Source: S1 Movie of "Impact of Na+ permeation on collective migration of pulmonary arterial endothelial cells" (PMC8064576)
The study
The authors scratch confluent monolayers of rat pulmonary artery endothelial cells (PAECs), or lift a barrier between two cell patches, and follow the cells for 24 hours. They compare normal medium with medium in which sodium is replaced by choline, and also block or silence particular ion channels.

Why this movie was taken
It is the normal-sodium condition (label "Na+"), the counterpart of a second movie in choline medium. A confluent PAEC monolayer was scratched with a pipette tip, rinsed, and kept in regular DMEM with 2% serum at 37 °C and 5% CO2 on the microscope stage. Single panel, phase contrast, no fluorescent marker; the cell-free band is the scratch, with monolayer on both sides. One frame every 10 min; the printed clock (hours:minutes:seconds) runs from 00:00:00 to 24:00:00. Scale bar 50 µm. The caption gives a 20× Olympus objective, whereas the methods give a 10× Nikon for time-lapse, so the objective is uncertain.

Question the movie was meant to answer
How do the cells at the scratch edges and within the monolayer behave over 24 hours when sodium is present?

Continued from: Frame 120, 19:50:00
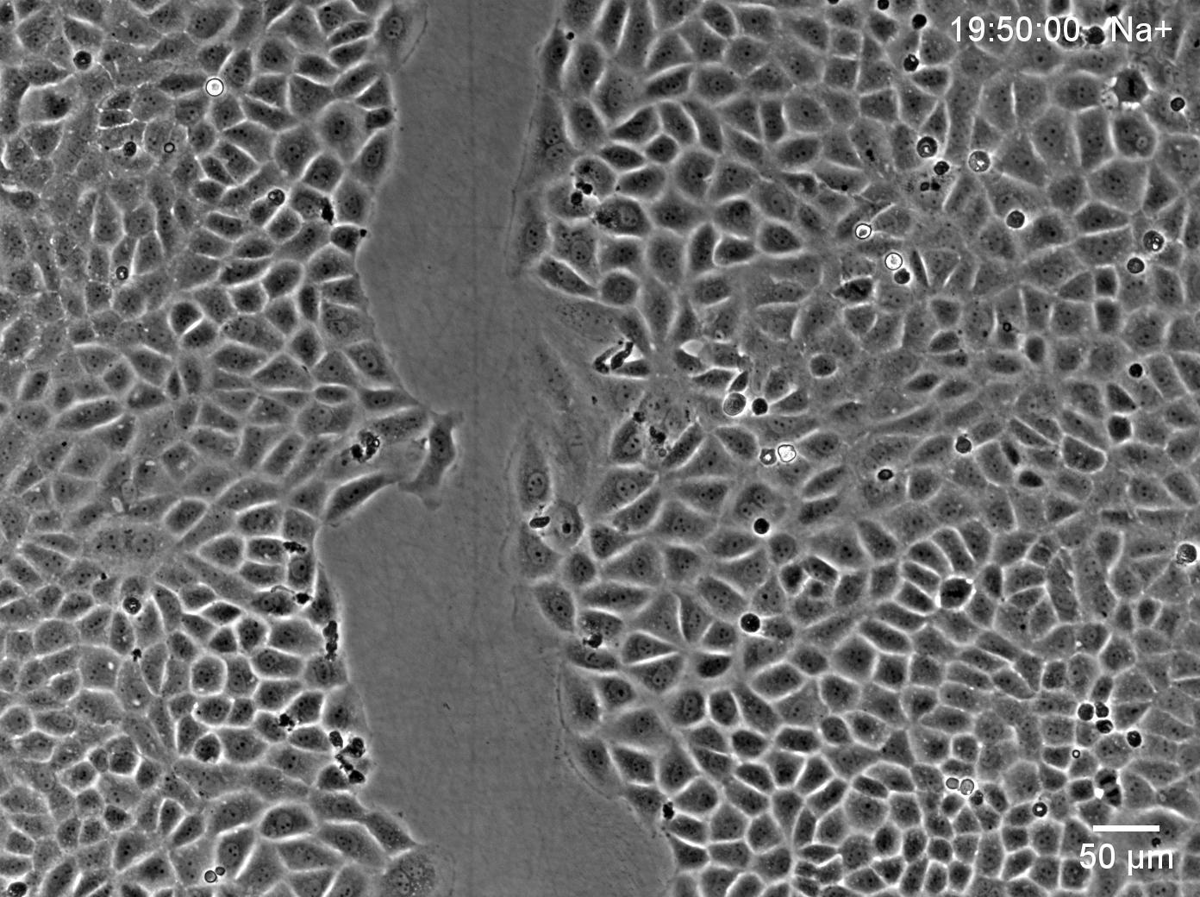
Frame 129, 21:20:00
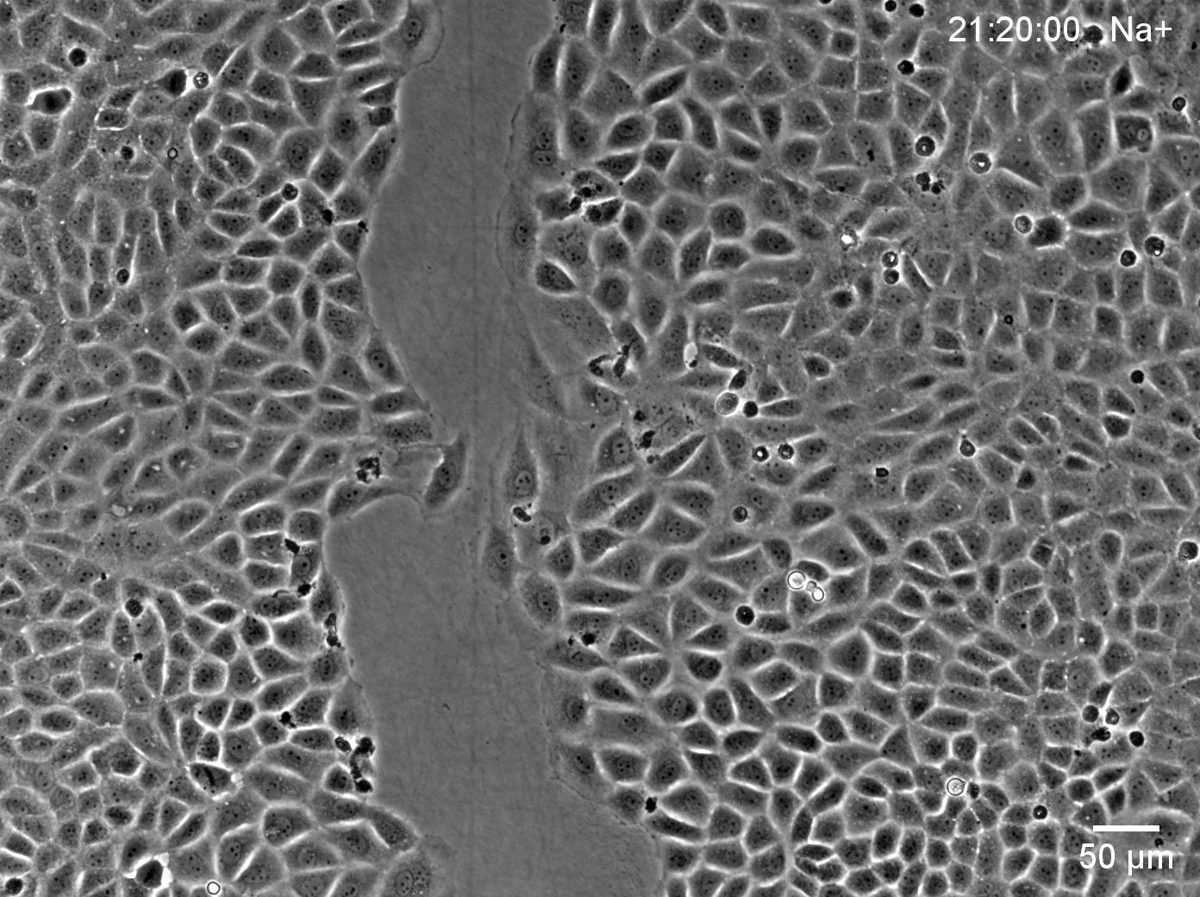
The two fronts are almost in contact, and now the damaged-strip side does most of the closing. Below the pointed lamella, an edge cell pushes out about 25-30 µm with its nucleus, while the spindle-shaped cell opposite gains only a few micrometres, narrowing the gap between the fronts to about 20 µm. The thin arc to its followers persists, so traction has still not broken that link. The compact margin gains about 10 µm with its debris, and the uppermost cells opposite spread about 15 µm; the debris-lined stretch still lags and the deepest cells show no common drift.

The edge cell that rounded by 19:50 flattens without clearly separate daughters, so mitosis there is unconfirmed. Elsewhere, a deep cell shows a metaphase plate at 20:00 and separated chromatin by 20:20, and another cell behind the upper margin divides by about 20:50. Newly rounded dark cells opposite may be mitotic.

Division and death now seem to meet in one place: at the site of the pair that stayed shrunken after the 19:20 division, a compact dark body blebs by 20:20 and has phase-bright lobes by 20:50. A daughter that failed to re-spread has probably died, perhaps after a faulty mitosis, though chromosomes cannot be followed here. Older spheres dull, and neighbours keep the sheet closed.

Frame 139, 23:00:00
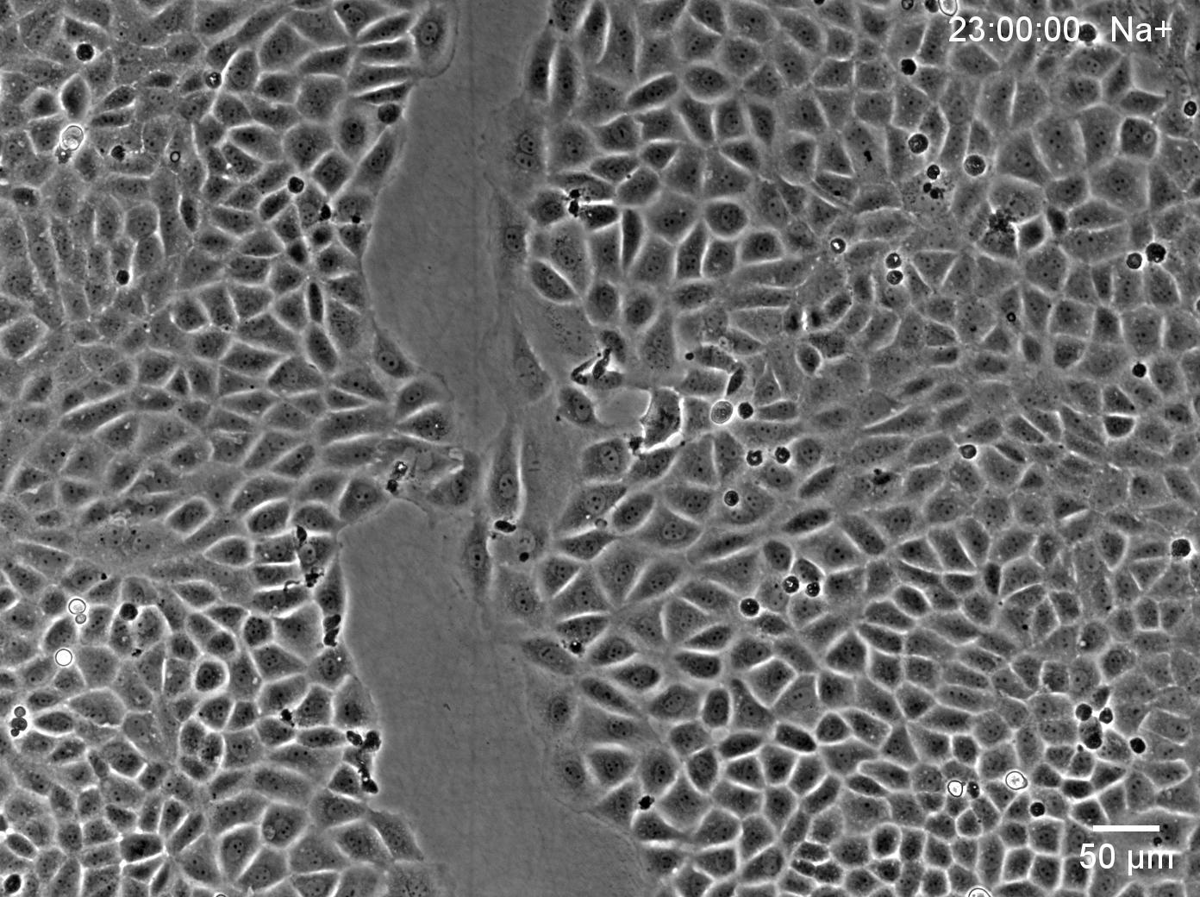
The two fronts now appear to meet at one point. The spindle-shaped cell moves about 8 µm and the cell facing it about 11 µm, and their thin lamellae leave little or no bare dish between them, though phase contrast cannot show whether a junction has formed. The wound stays open above and below. Cells behind the spindle-shaped cell fill in along the old thin arc and carry debris about 20 µm gapward, so the link held and followers are catching up. Compact-margin edge cells gain about 5-15 µm; the debris-lined edge still lags.

Beside the damaged strip, a flat debris-bearing cell abruptly contracts between 22:40 and 22:50, leaving a bare patch roughly 40 µm wide. Its adhesions probably failed under tension or as it began to die; this is the clearest break in the sheet so far, and whether neighbours reseal it is not yet visible.

A cell in the rows behind holds a metaphase plate at 22:30-22:40, separates its chromatin at 22:50 and has two daughters by 23:00. Several deep cells, at least three of them in the damaged-strip sheet, bleb at 22:10 and are phase-bright by 22:30, while an older bright group dulls.

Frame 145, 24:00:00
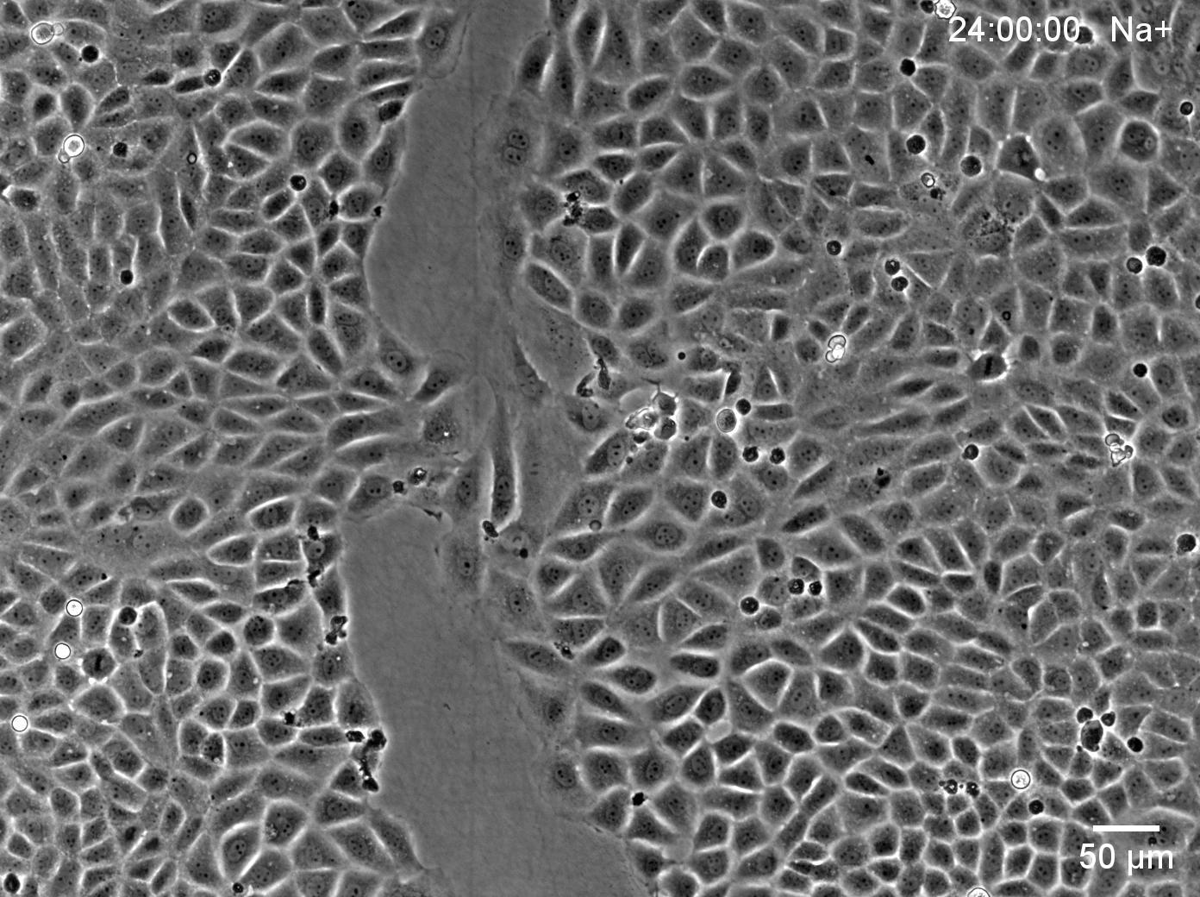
The sheet reseals its own breach. The contracted cell beside the damaged strip stays rounded for most of the hour and is a cluster of bright and dark blebs by 24:00, so it was probably dying as it let go. Flat neighbours cover the patch it left, which shrinks from about 23:20 and is no longer bare by 23:50, probably by lamellipodial spreading.

The meeting point is holding: its cells shift only a few micrometres, while followers behind the spindle-shaped cell crowd in by about 10-15 µm and carry debris along. Compact-margin cells gain about 5-10 µm; the debris-lined edge hardly moves.

Two deep cells bleb at 23:10 and are phase-bright within 10-20 minutes. Another rounds up and holds a metaphase plate from 23:40, undivided at 24:00.

After 24 hours in sodium, the wound is bridged but not closed: roughly three quarters of the cell-free area is covered, with about 40-85 µm still open above the bridge and 55-150 µm below. Closure came from edge crawling with the rows behind drawn along: over the day, cells starting about 40, 85 and 130 µm behind the damaged-strip margin moved some 63, 33 and 21 µm gapward, and those beyond 250 µm about 2 µm. Division and death continued alongside.

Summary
Pulmonary artery endothelial cells close the scratch as a connected sheet. Free-edge cells extend lamellae, their bodies catch up, and followers fill in behind, probably through Rac-driven actin protrusion, actomyosin traction and cadherin junctions; none of these was labelled. At 00:00 the margins were compressed and about 290 µm apart; by 01:00 the cells had begun to spread. Advance was patchy, led until about 08:30 by the stretch beside the damaged strip, while the mean gap narrowed by only 4-5 µm per hour. From 10:00 closure ran at about 9-15 µm per hour for most of the movie, as the compact margin opposite the debris-lined edge joined in by 11:30 and its lowest cells by 15:50. A spindle-shaped cell led from the debris-bearing side after 13:00 and stayed linked to its followers. The fronts apparently met by 23:00, and the bridge held at 24:00. About three quarters of the cell-free area was then covered, with gaps of roughly 40-85 µm above the bridge and 55-150 µm below. Division and death continued throughout, yet the sheet stayed essentially continuous. It covered a patch exposed by a contracting cell at 22:50 within about an hour.

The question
The movie answers this clearly for the edges and for how far movement reaches into the sheet. With sodium present, edge cells crawl in cohesively and unevenly, bridging but not closing the wound (00:00, 14:00, 18:20, 24:00). No cell clearly detaches and migrates alone. Movement fades with depth: over 24 hours, cells starting about 40, 85, 130 and 180 µm behind the faster margin moved some 63, 33, 21 and 9 µm gapward, and those beyond 250 µm about 2 µm. In MDCK and HaCaT epithelial sheets, forces are correlated over about 170 µm (PMC6110746), so junctional pull is a plausible cause, but forces were not measured here. Deeper cells stay packed, rearrange locally, divide and die. The mean gap fell from about 290 to 70 µm; in the companion choline field it fell from about 300 to 240 µm, with most of that in the first 8-9 hours. Both sheets therefore start to spread, but only the sodium sheet sustains and speeds its advance. With one field per condition this fits a need for sodium without proving it, and cannot show which channel matters; that needs replicates and the channel experiments.

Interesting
1. The lower debris-lined edge advanced only about 40-50 µm, against roughly 120-185 µm opposite. Crushed cells or debris may impede protrusion, although debris was also carried along. The difference is clear, the cause uncertain. Compare washed scratches with barrier-lift wounds, and add debris to clean edges.

2. Dying cells bleb, become bright spheres and later dull, usually without lasting holes. This suggests apoptosis, extrusion and secondary necrosis while neighbours preserve the barrier. I am fairly confident of the sequence, less of the mechanism. In one place a daughter that failed to re-spread after a division at 19:20 probably died from 20:20, so some deaths may follow faulty mitosis. In epithelia, crowding lets sodium in through ENaC and helps select cells for extrusion (PMC12571905), but similar bright spheres also appear in the choline movie, so low serum or light stress may matter more. Test with caspase and membrane-permeability dyes, confocal side views, a chromatin marker, amiloride, and unwounded or unilluminated controls.

3. Cells behind the spindle-shaped leader are elongated toward the gap at 24:00, unlike at 00:00. Its pull may orient followers through junctions, or they may align while filling space; in epithelia, followers can also pull on the future leader (PMC6110746). Confidence is moderate for alignment, low for cause. Ablate the leader, measure traction, or disrupt VE-cadherin locally.

